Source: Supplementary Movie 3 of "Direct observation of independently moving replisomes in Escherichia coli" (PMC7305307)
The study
The authors change the shape of Escherichia coli cells and use a temperature-sensitive dnaC allele, which blocks new rounds of DNA replication at 40 °C, to follow how a single chromosome is copied and distributed inside a living cell.

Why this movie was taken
It accompanies the experiments on cells widened with A22, a drug that inhibits polymerisation of MreB, the protein that maintains the rod shape. By the general protocol, cells sit under an agarose pad with A22 (3 µg/ml) at 40 °C for 2.5 h, are moved to room temperature for 10 min to let replication start, then return to 40 °C for imaging. The strain is probably the dnaC(ts) one with labelled chromosome, origin and terminus, but the file does not say. The frames shown are one greyscale transmitted-light panel, apparently phase contrast: cells dark, surroundings grey with bright halos. No fluorescent marker is visible. Scale bar 5 µm. 15 frames; no clock is printed and the interval is not stated.

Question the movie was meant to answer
How do the outline, size and number of widened cells change over time, if at all, and do the cells behave alike?

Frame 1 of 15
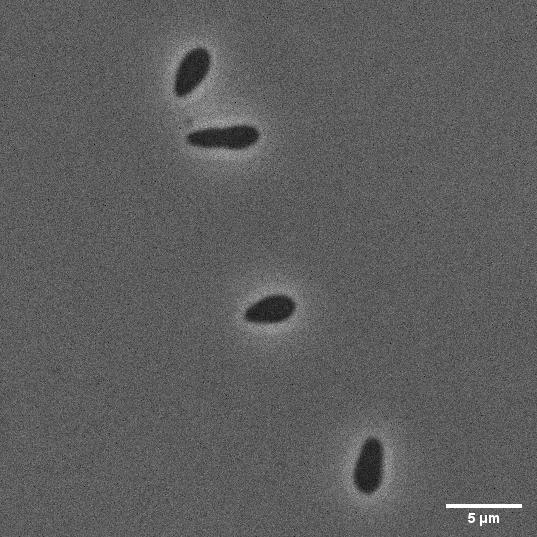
Four *E. coli* cells lie separately under the agarose, each a single compartment enclosed by a peptidoglycan wall that bears the turgor pressure. Normally, MreB filaments under the inner membrane steer wall synthesis around the circumference, so a rod lengthens at constant width, while FtsZ builds the septum at midcell. A22 blocks MreB polymerisation, so growth continues but new wall is inserted with less guidance and the cell swells sideways. In a later study using the same treatment, cells about doubled in width while the agarose kept their height near 1 µm [PMC10020239], so these are probably flattened too. The dnaC block at 40 °C stops the helicase loader from starting new replication rounds, although growth can go on. Only the envelope can be followed here, since no DNA label is visible.

The cells have already partly lost their rod form. Three are stout and pear-shaped, about 3.3–3.6 µm long and 1.7 µm wide, against less than 1 µm for rods in this study, with one pole broader than the other. That asymmetry suggests uneven widening, perhaps because older polar wall is inert and keeps its former curvature. The fourth is longer, near 4.7 µm, and slimmer, with a shallow waist between its halves. It may be starting to divide, or its two halves may have widened unequally; one frame cannot decide. All four are uniformly dark, so none looks lysed.

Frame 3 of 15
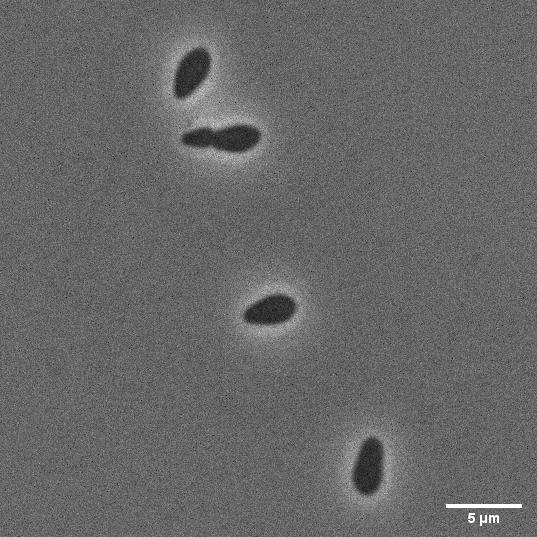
The waisted cell is now dividing, which settles the doubt left by the first frame: its shallow waist has deepened into a sharp notch on both sides, while the cell lengthened from about 4.7 to 5.1 µm. A furrow this narrow and local fits septal wall synthesis guided by an FtsZ ring, so A22 has not stopped division here. The dnaC block need not stop it either: in other dnaC2 cells at 40 °C, replication already under way mostly finishes and division continues [PMC3308344]. Whether this cell holds two separated chromosomes is unseen.

The division is unequal. The furrow leaves a slim compartment about 2.0 µm long and a stouter one near 3.1 µm, and the stouter one is also widening, from about 1.4 to 1.6 µm. An off-centre nucleoid could explain this, or disturbed Min positioning, since Min oscillations lose their regularity in flattened, irregular *E. coli* [PMC4601790].

The two halves remain joined, and phase contrast cannot show whether their cytoplasm is already separate. The three pear-shaped cells enlarge only slightly, in length and width, with no clear furrow, so growth continues in all four but only one is clearly dividing.

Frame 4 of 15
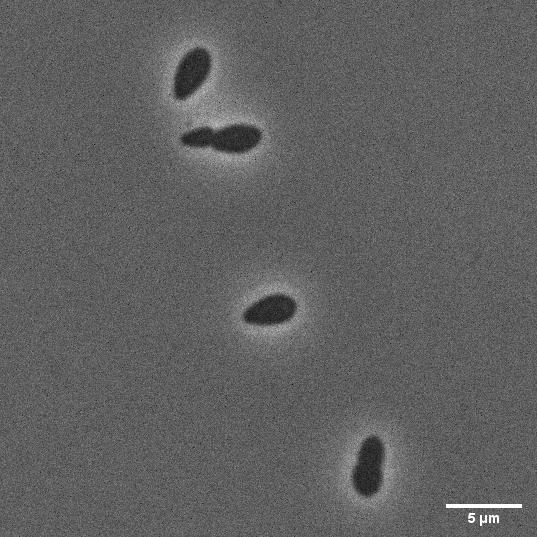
A second cell is probably starting to divide. The lowest pear-shaped cell has gained a small indentation on each flank near midcell, about equally deep on the two sides although sharper on one, while its length rises from about 3.7 to 3.9 µm. Two opposite dents at the same level fit an FtsZ ring that is already building septal wall around much of the circumference. The cell could instead be swelling on either side of a band of wall that is not yielding; a deepening waist would favour division. The earlier count of one dividing cell may therefore need to become two.

In the first divider, the notch is slightly sharper and the slim half more rounded beside it, as expected if septal wall is being shaped into new poles. The stout half still widens, and the halves remain attached. The other two cells enlarge slightly without a furrow, so division is not synchronised between cells.

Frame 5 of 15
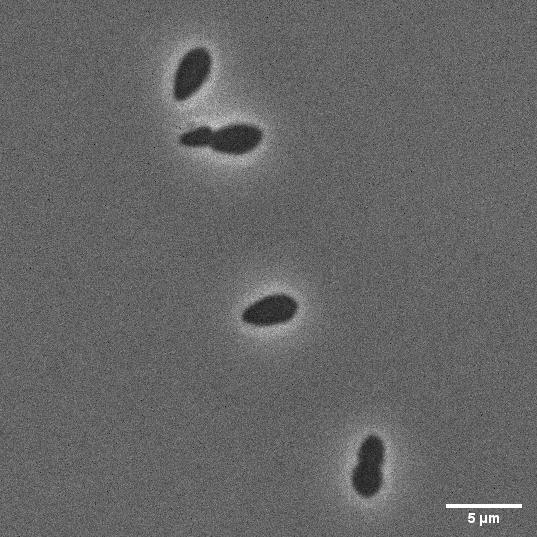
The lowest cell now looks committed to division, so the count of dividing cells rises to two. Its waist has deepened on both flanks together, to nearly 0.2 µm on each, while the cell stays about 3.9 µm long. A dent that sharpens equally on opposite sides at one level is better explained by septal wall synthesis than by bulging beside unyielding wall, and it suggests that the ring is working on both flanks at once, though FtsZ itself is unseen. This cut is more even than the first divider's, leaving halves of roughly 1.8 and 2.1 µm, so unequal division is not a fixed result of widening.

The first divider's notch is barely deeper, and its stout half swells a little more, so wall growth outside the septum continues during constriction. The halves remain attached. The other two cells enlarge only slightly, without a furrow.

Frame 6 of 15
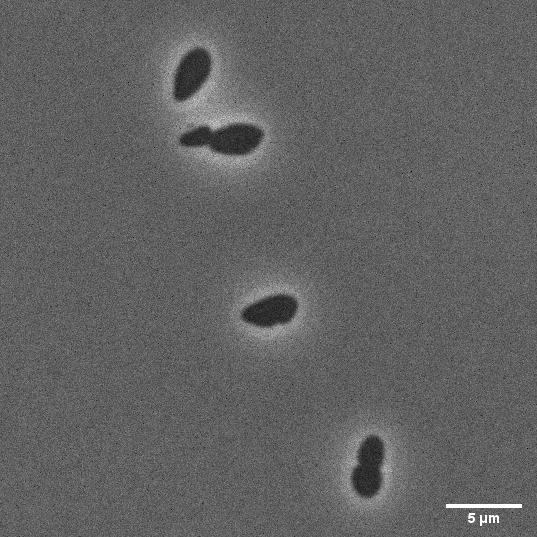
A third cell now appears to be starting division. The middle pear-shaped cell, smooth a frame ago, has a small, sharp indentation on one flank, while the opposite flank stays convex and its length hardly changes, at about 3.6 µm. The lowest cell was indented on both flanks when its furrow first showed, so this one-sided start is different. In other spherical or MreB-deficient *E. coli*, FtsZ can form arcs rather than closed rings, so a septum growing inward from one side is the likeliest reading; deepening would confirm it. The indentation lies about three-fifths of the way toward the broad pole. Because that end is wider, the cut could divide the volume more evenly than the length, though the nucleoids that help place the ring are unseen.

In the lowest cell, the waist is sharper on one flank and its halves are rounding beside it, which supports division. The first divider's neck is no narrower, but its stout half keeps swelling and its slim half begins to tilt. The uppermost cell shows no furrow, so the four cells are at different stages under the same treatment.

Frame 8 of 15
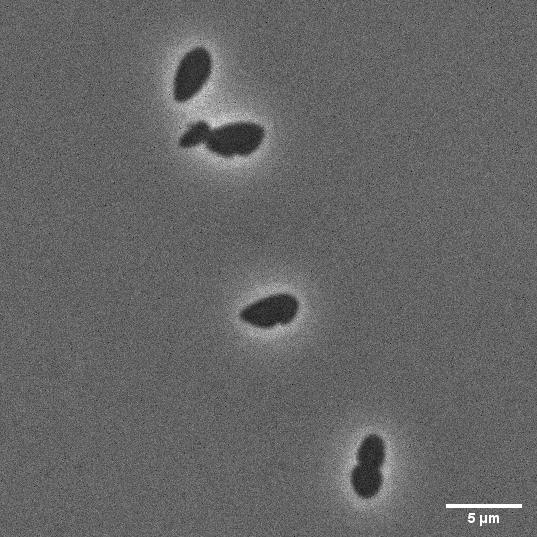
The first divider now seems close to parting into two daughters, because its slim half has turned to lie obliquely against the stout half. Its inner end has slid nearly 0.5 µm sideways over the stout half's pole, while its far tip moved about half as far the other way. A rigid shared wall would resist such bending, so the septum has probably closed and amidases are splitting its peptidoglycan, leaving at most a narrow hinge at one edge. The stout half grew from about 3.5 to 3.75 µm long and its inner end advanced, whereas the slim half did not grow, so growth of one partner against another held by agarose could drive the turn. The two still touch.

The stout half also shows a fresh one-sided nick near its middle. If it deepens, this compartment is starting another division before its sister has left, perhaps because it inherited more than one nucleoid.

The middle cell's notch is slightly deeper, still on one flank, which strengthens the division reading. The lowest cell's waist hardly advances, and the uppermost cell only enlarges a little, without a furrow.

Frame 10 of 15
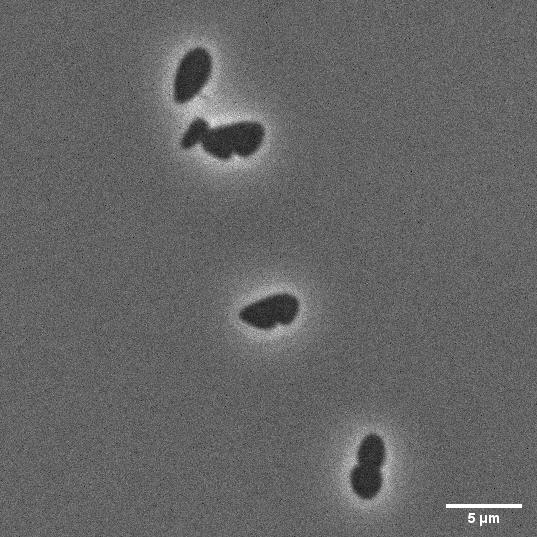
The stout daughter of the first divider is now starting a second division, as its nick has persisted and deepened from about 0.1 to nearly 0.4 µm on one flank while the other stays smooth. Septal wall is therefore probably being built inward from one side, as in the middle cell. This daughter also lengthens from about 3.75 to 4.1 µm, so growth continues during constriction. It may hold two nucleoids, though its DNA is unseen.

Its slim sister turns further and now lies steeply across the stout daughter's inner end, while its own size does not increase. The place where they touch has moved from the sister's inner pole toward its flank. A hinge of shared wall would keep the contact at that pole, so the two have probably come apart and the growing stout daughter is pushing its sister around. The sister's lack of growth could reflect a small share of DNA or ribosomes, which this movie cannot test. They still touch.

The middle cell's one-sided cleft deepens slightly; the lowest cell's waist barely advances. The uppermost cell enlarges marginally without a furrow, so the cells remain unsynchronised.

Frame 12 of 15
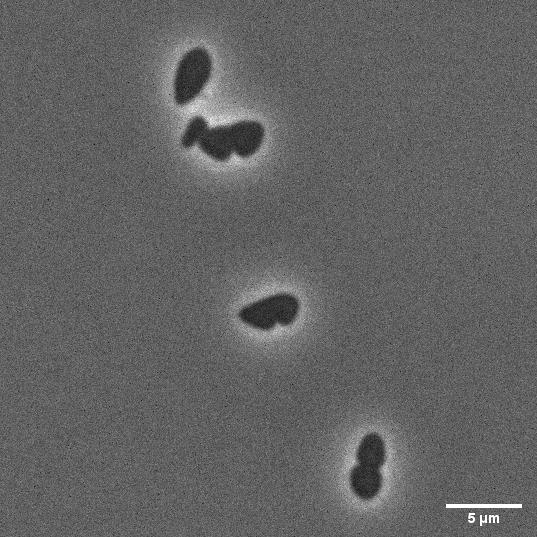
The stout daughter is now probably constricting from both sides. Its cleft has deepened, and its opposite flank, nearly straight before, dips slightly at about the same level. An FtsZ arc may therefore be extending toward a ring, although this second dip is still shallow; the lowest cell, by contrast, was indented on both flanks from the start. The inner half bulges more roundly beside the cleft, and the whole daughter lengthens from about 4.1 to 4.2 µm. Wall is therefore still being added outside the septum while septal wall is built.

The slim sister still touches it and has not grown. The contact has moved further along the sister's flank as the stout daughter's inner end swells against it, which supports pushing rather than the sister's own growth as the cause of its movement, and makes separation of the two more likely.

The middle cell's cleft deepens but stays one-sided, and the lowest cell's waist has not narrowed. Growth is also slowing: the separate cells gain only about 3% in outline area here, against 8–11% between the first frame and the third, if the frames are evenly spaced. The uppermost cell still has no furrow.

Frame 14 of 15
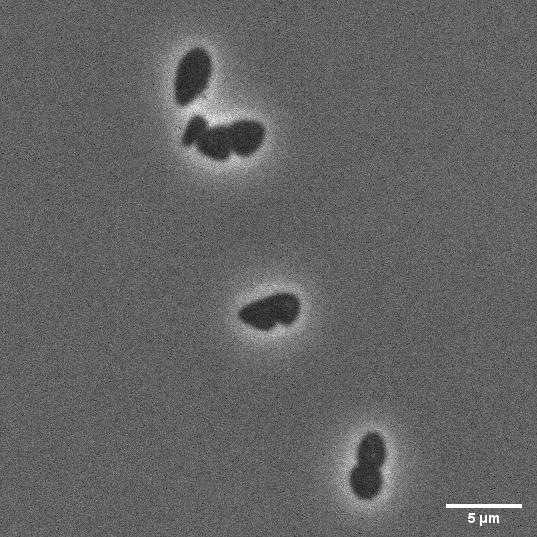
The stout daughter is now dividing from both flanks. The second dip, doubtful before, has sharpened into a notch opposite the older cleft, so the septal machinery has probably spread from its first arc around most of the circumference. The older cleft hardly advances, so the later flank is catching up. This cut is nearly even, about 2.3 and 2.2 µm, although the daughter came from an unequal division. One lineage can therefore place septa differently from one division to the next, perhaps following nucleoid positions that are unseen here.

The daughter lengthens from about 4.3 to 4.5 µm, mostly toward its slim sister. The sister barely moves this time, so their contact tightens; it may be held by the agarose.

The middle cell lengthens marginally with its cleft still one-sided, while the lowest cell's waist seems stalled. A faint paler spot in its upper half could be an internal membrane vesicle, known from other MreB-deficient cells, or just optical. The uppermost cell still has no furrow.

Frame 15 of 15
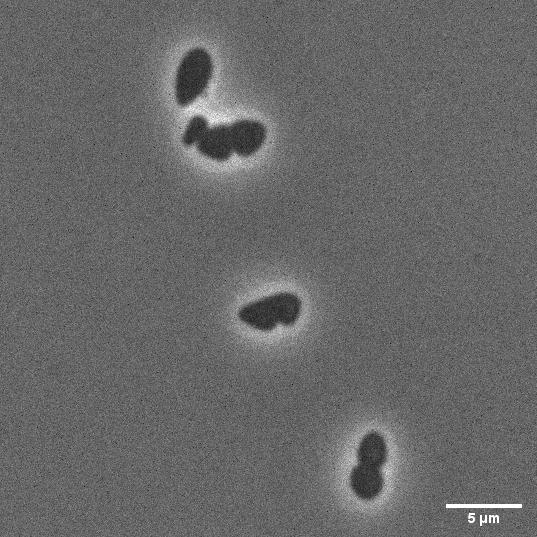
The cells hardly change over this last interval: each keeps its outline, and the small common shift of all of them is drift rather than growth. The stout daughter stays near 4.5 µm with neither notch clearly deeper, so its septum is still incomplete, and its slim sister remains pressed against it by its flank. The middle cell's cleft is still one-sided and the lowest cell's waist has not narrowed. A faint pale patch remains in the lowest cell's upper half, weaker and more diffuse. Because the interiors of the cells have grown paler in general, an optical effect of their increasing width is at least as likely as an internal vesicle.

Over the whole movie, the widened cells grew without visible lysis, but all slowed together, which points to a shared limit such as nutrients, light or the drug. They did not divide alike. One divided unequally and its larger daughter began again, two constricted without separating, and the uppermost enlarged without a furrow. Septation is therefore possible with MreB blocked, though often uneven around the circumference and, in these cells, mostly unfinished. Differences in DNA content might explain the variation, but no chromosome is visible here.

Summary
*E. coli* shape depends on two wall-building systems: MreB-guided synthesis along the sides keeps width constant, and FtsZ-guided synthesis builds the septum. A22 removes MreB guidance, so these cells grow while widening, and the furrows show that septation can still start. In frame 1 four cells are present, three pear-shaped and one waisted. By frame 3 the waisted cell is dividing unequally. By frame 8 its slim half turns, and by frames 10–12 the contact has moved from the slim half's inner pole to its flank, so the two are probably separate daughters that still touch. The stout daughter shows a nick in frame 8, a clear cleft by frame 10 and notches on both flanks by frame 14. The lowest cell indents on both flanks together in frame 4, then stays waisted. The middle cell's cleft appears in frame 6 and remains one-sided to frame 15. The uppermost enlarges without a furrow. FtsZ, septal closure and DNA are not visible, so their roles here are inferred.

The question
Largely answered for these cells: the outlines change and the cells do not behave alike. From frame 1 to 15 the uppermost cell grows from about 3.4 to 3.7 µm, the middle from 3.3 to 4.0 µm and the lowest from 3.6 to 4.3 µm, and each widens from about 1.7 to 1.95 µm; the uppermost gains proportionally more width than length, as expected without MreB. The stout compartment grows from 3.1 µm (frame 3) to 4.5 µm. Growth slows in all: outline areas rise 22–53% over frames 1–8 but only 5–17% over frames 8–15. Furrows are visible from frames 1–3, 4, 6 and 8, and one cell has none. The count probably rises from four to five, though the two daughters still touch. With four cells, no stated interval and no untreated control, rates and the drug's own effect cannot be judged.

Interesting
First, two furrows (the middle cell and the stout daughter) start on one flank, and the stout daughter's later reaches the other, whereas the lowest cell furrows on both flanks together. FtsZ may assemble as an arc that sometimes extends around a wide, flattened cell. The asymmetry is clear, its cause only probable, since this view cannot show the whole circumference. Imaging FtsZ and new wall (fluorescent D-amino acids) in three dimensions would test this.

Second, the slim compartment stays near 2.0 µm and gains no area, while its stout partner lengthens by over 40% and furrows again. If this cell copied its chromosome only once, the stout half may have kept both copies, leaving the slim half without DNA; too few ribosomes is another possibility. The difference is clear in this one pair; the reason is a guess. Labelled chromosomes and a ribosome reporter, followed through many unequal divisions, could separate these.

Third, the lowest cell's waist stays about 1.2 µm across from frame 8 to the end while its two lobes still swell slightly, and the middle cell's cleft deepens little after frame 12. This coincides with the slowing of growth in all cells, so a shared limit, such as nutrients, light or prolonged A22, is as plausible as septal DNA or a shortage of septal enzymes. I am fairly sure of the stall and unsure of its cause. Longer imaging, A22 washout, nucleoid labels and loss of SlmA would help test this.

